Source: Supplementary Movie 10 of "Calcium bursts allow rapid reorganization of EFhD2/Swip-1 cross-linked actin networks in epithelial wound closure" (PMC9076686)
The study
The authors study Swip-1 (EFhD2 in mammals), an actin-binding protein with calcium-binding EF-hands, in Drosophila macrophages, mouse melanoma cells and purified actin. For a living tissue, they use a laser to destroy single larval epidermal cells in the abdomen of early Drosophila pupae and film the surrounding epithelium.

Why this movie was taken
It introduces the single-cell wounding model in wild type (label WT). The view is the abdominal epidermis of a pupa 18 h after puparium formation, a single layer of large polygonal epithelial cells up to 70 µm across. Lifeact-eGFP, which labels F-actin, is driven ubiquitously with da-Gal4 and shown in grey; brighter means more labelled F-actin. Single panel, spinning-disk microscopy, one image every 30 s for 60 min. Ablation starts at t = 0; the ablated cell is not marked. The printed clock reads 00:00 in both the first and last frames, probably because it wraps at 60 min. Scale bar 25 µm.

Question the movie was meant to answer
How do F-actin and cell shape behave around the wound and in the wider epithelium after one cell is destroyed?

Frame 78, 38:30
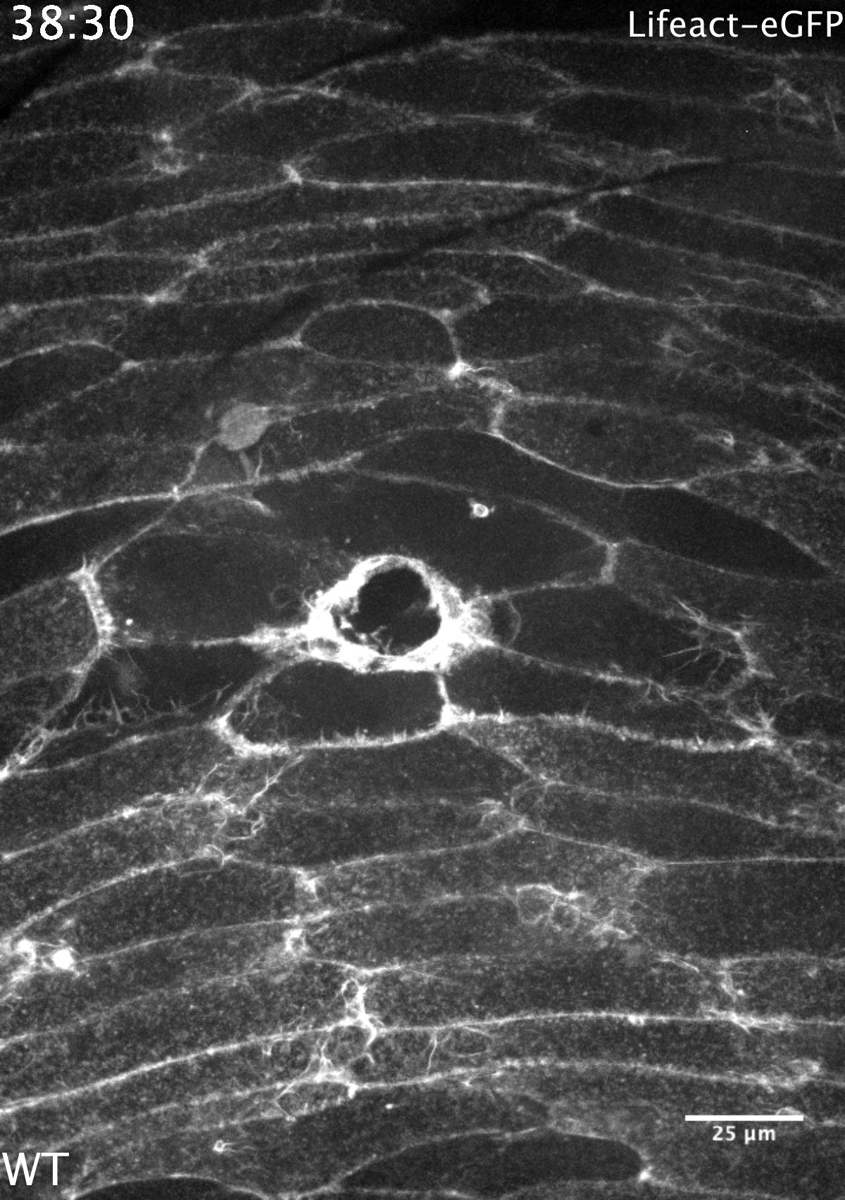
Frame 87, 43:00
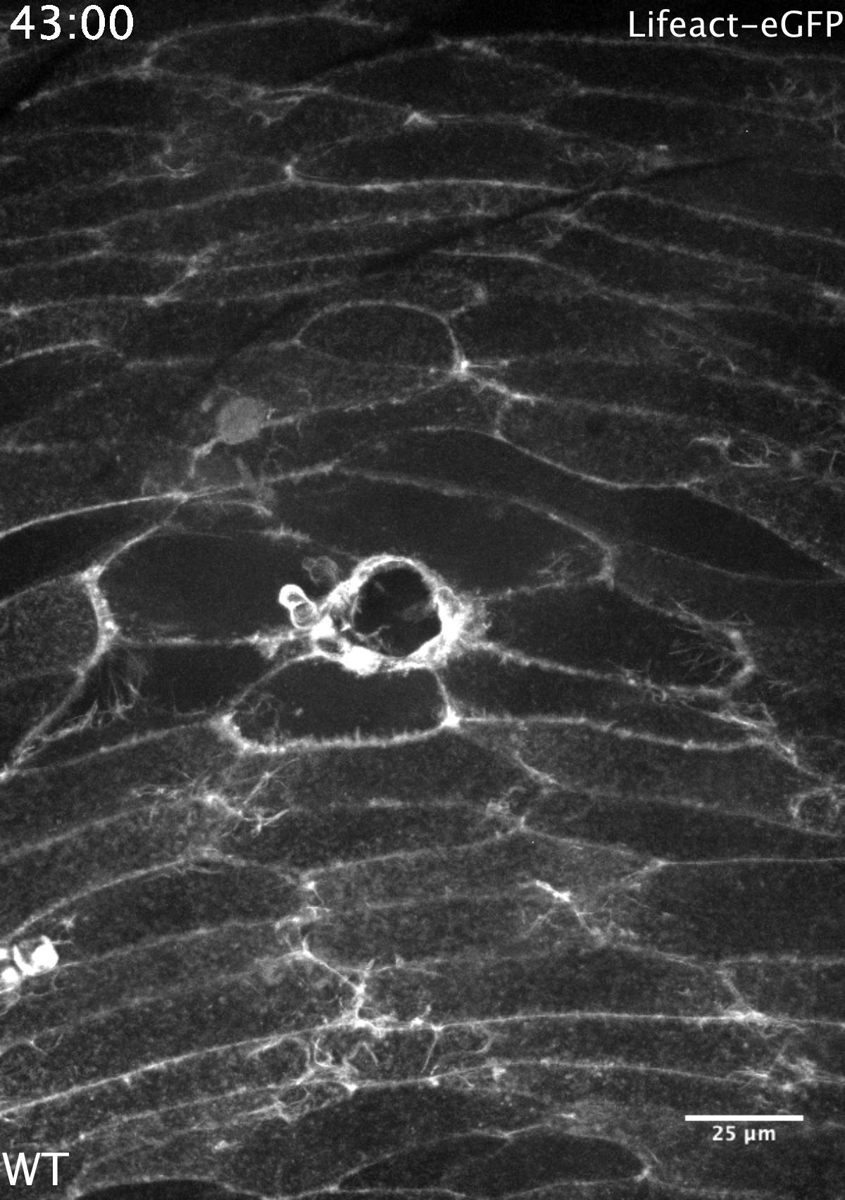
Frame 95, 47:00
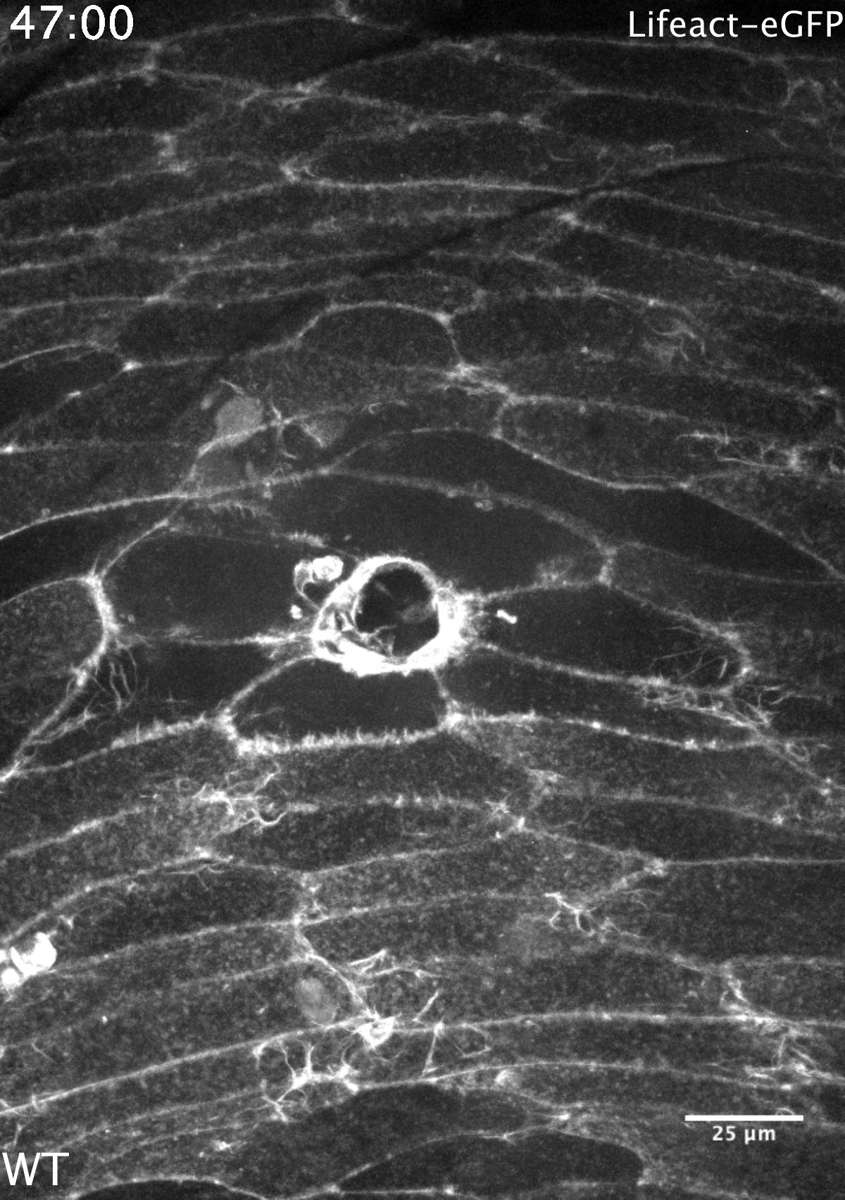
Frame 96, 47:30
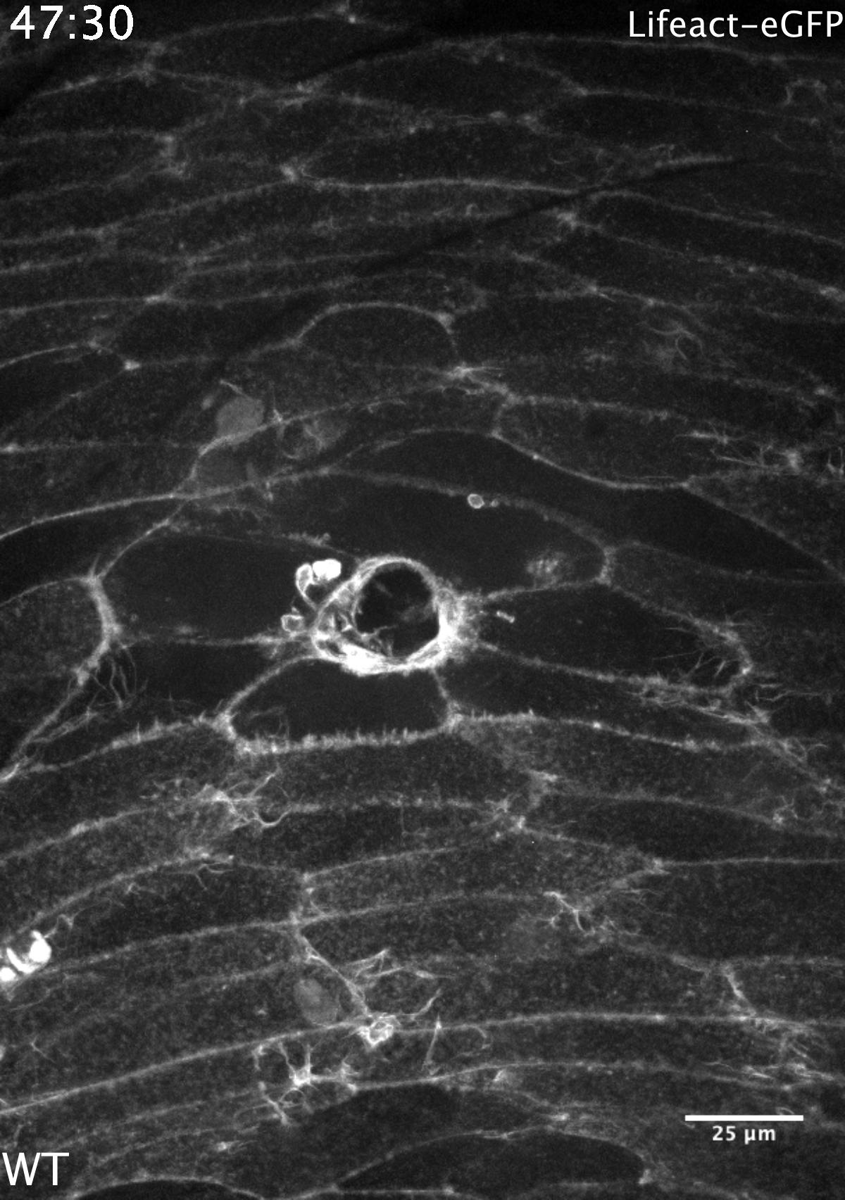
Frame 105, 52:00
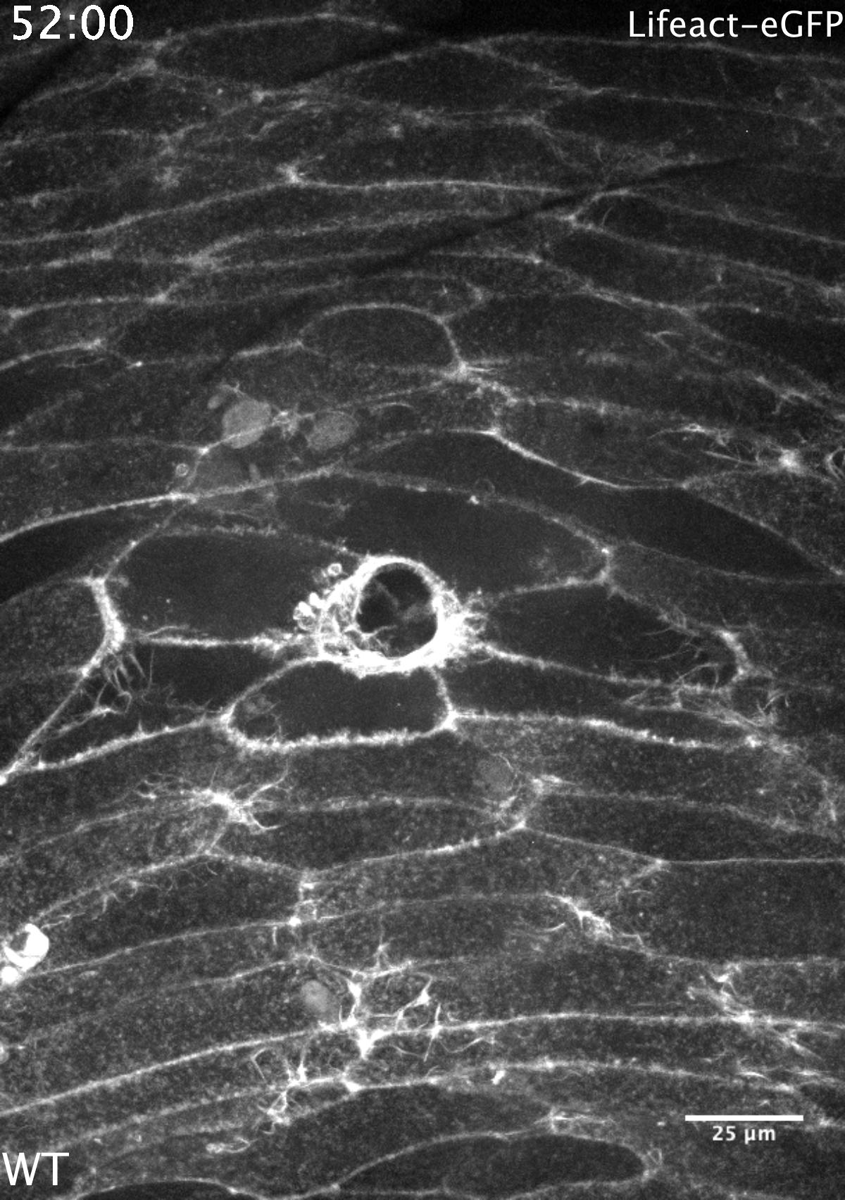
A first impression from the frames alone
Serial F-actin coating and compaction of 4-6 µm compartments beside the rim. The frames show faint Lifeact rings that brighten, pair up, become compact filled bodies and then fade or give way to small rings. This repeats for about 20 min: rings at 38:00-41:00, a figure-eight pair at 42:30-43:00, separated bodies at 44:30-46:00, a crowd at 48:00-51:00, and large bright bodies at 54:30 that shrink by 59:30. The background does not mention this. Actin coats that assemble on and squeeze large vesicles are known from secretory granules and macropinosomes. My inference is that these wound-edge cells take up or compress surplus membrane as the rim shortens. Crumpling after fluid loss, secretion, or engulfment of dead-cell remnants could look the same.

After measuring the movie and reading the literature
Actin repeatedly coats shrinking compartments beside a wound
In one wounded fly pupa, at least three cells beside a one-cell wound repeatedly showed bubble-like compartments a few micrometres wide outlined by actin, and all five that could be measured became smaller within a few minutes.

The limits come first. This is one animal. Neither of the two other movies opened repeats the sequence, no membrane or fluid marker exists, and the whole-sheet comparisons I ran did not show enrichment near the wound. Those detectors were swamped by junctions, so they settle nothing; wound dependence is untested.

What is seen is clear. Once the rim has become a thick actin ring, closed Lifeact outlines appear beside it in the left neighbour at frame 77, pair up, flare into compact bodies, and are followed by new outlines until the end. The right neighbour does the same, and the upper neighbour holds a cluster that flares 13 times from frame 37, about every 3.5 minutes. That makes at least three bordering cells.

Seven compartments were chosen by eye for measurement. Two merged with the rim; all five others ended smaller. The cleanest, a ball in the left cell, fell from 16.0 to 5.6 um2 in two minutes. A brightness rise beforehand was measured in four of the five. Some numbers weaken the picture: one right-hand body barely shrinks at a fixed threshold, one upper cluster briefly grows, two cases dim as they shrink, and two tracks contain jumps that leave identity uncertain. The largest left body mostly fades, contrary to the first reader.

The likeliest account is membrane-bound, fluid-filled compartments that take on a temporary actin coat and contract. Whether they are sealed vesicles or deep invaginations is open, because some sit on stalks joined to the rim. The upper cluster lies where the laser shaded the neighbour and where puncta appeared at frames 13-24, so repair or debris uptake may explain it. Force from actin, and disposal of surplus membrane, are untested ideas.

The Swip-1-eGFP movie shows small bodies and a lasting 5 um cluster behind the rim, but ends at 30 minutes. The swip-1 mutant shows granules and no clear ring series by eye, yet my detector did not tell it from wild type; nothing follows about the gene.

The paper does not describe the behaviour. Figure 4c shows this wound but ends at 30 minutes; Figure 5 measures wound area; the text, reviews and supplement are silent. The nearest paper opened shows transient actin coats squeezing new macropinosomes in cultured cells; a second shows actin-coated granules crumpling in fly glands. Only the wound-side setting and the local recurrence are left as new. A membrane marker, fluid dye and fast z-stacks, with unwounded controls, would decide it.

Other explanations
Probabilities for the rim and upper-cluster events together; sealed vesicles (0.35) are above.
1. Inverse blebs or surface-connected invaginations filled by extracellular fluid: about 0.25. For: stalks, two-lobed forms on the rim, an arc in the right neighbour that comes and goes (f78-84, f98-104). Against: right f93-97 and the upper cluster look free of the rim, though without z this is not decisive.
2. Debris uptake or membrane-repair endocytosis after laser damage: about 0.2. For: the upper cluster lies in the laser-shaded zone with puncta at f13-24. Against for the left: starts at 38 min and looks empty.
3. Large-vesicle exocytosis with post-fusion actin coats: about 0.1. For: same look and size. Against: no granule store visible beforehand.
4. Haemocyte under the sheet: about 0.05. Large grey cells occur, and a bright multi-part body at lower left persists f68-121. Against: rim bodies turn over in minutes and no cell body surrounds them.
5. Surface ruffles seen in section, focus change or display artefact: about 0.05. Against: sharp closed rings over consecutive frames, small drift.

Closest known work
NEAREST, PMC8590015 (opened): newly formed macropinosomes in human RPE1 cells carry a transient dense actin coat, are squeezed, and lose it. Same: transient coat and squeezing. Differs: growth-factor-stimulated cultured cells, no wound.
PMC10038153 (opened): Lifeact/Swip-1 coats form on 4-5 um glue granules after fusion and actomyosin crumples them. Same: fly, size, coat, compaction. Differs: salivary gland secretion.
LEFT AS NEW: only the setting, larval epidermal cells beside a single-cell wound, and the recurrence at one place in one cell.
PMC13597085 (opened by keyword): wound-induced syncytia in pupal notum; no actin-coated compartments in the passages returned; it cites a preprint on membrane damage and endocytosis that my search did not find.
PMC3314956 (opened by keyword): larval epidermal cell migration; no match for vesicle, vacuole, macropinocytosis or phagocytosis.
PMC9944300 (abstract only): inverse-bleb model of giant vacuoles. PMC11672324 (abstract only): compensatory endocytosis near a repaired membrane wound.

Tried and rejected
Each of these failed to show wound specificity.
1. Temporal-median transient map: compact transients occurred at all distances (for example 185 at 80-110 um); mostly junctions and filaments.
2. Junction-free tile scan: 220 tiles; the highest-scoring tile (71 frames) is at the bottom of the sheet, far from the wound. Filaments and junction motion contribute.
3. Compact-blob detector: at f76-121, detections over 2.5 um numbered 9 within 40 um, 26 at 40-70 um and 23 beyond 70 um, so no enrichment near the wound. It found the upper cluster but missed most rim-attached rings and fired on junction puncta, so the null is not valid either.
4. Control windows: same-cell left (at most 0.31 um2 after f45) and far right neighbour (0) were quiet. Lower neighbour (up to 40.9) and far left neighbour (up to 15.4; onsets f78, 86, 99, 101) were not; I attribute this to junctions in the windows but did not verify each onset.
5. Areas of crowded or large left bodies: merged with the rim.
6. Scale-bar auto-detection failed; scale read from the displayed bar.
Only one frame precedes the wound.

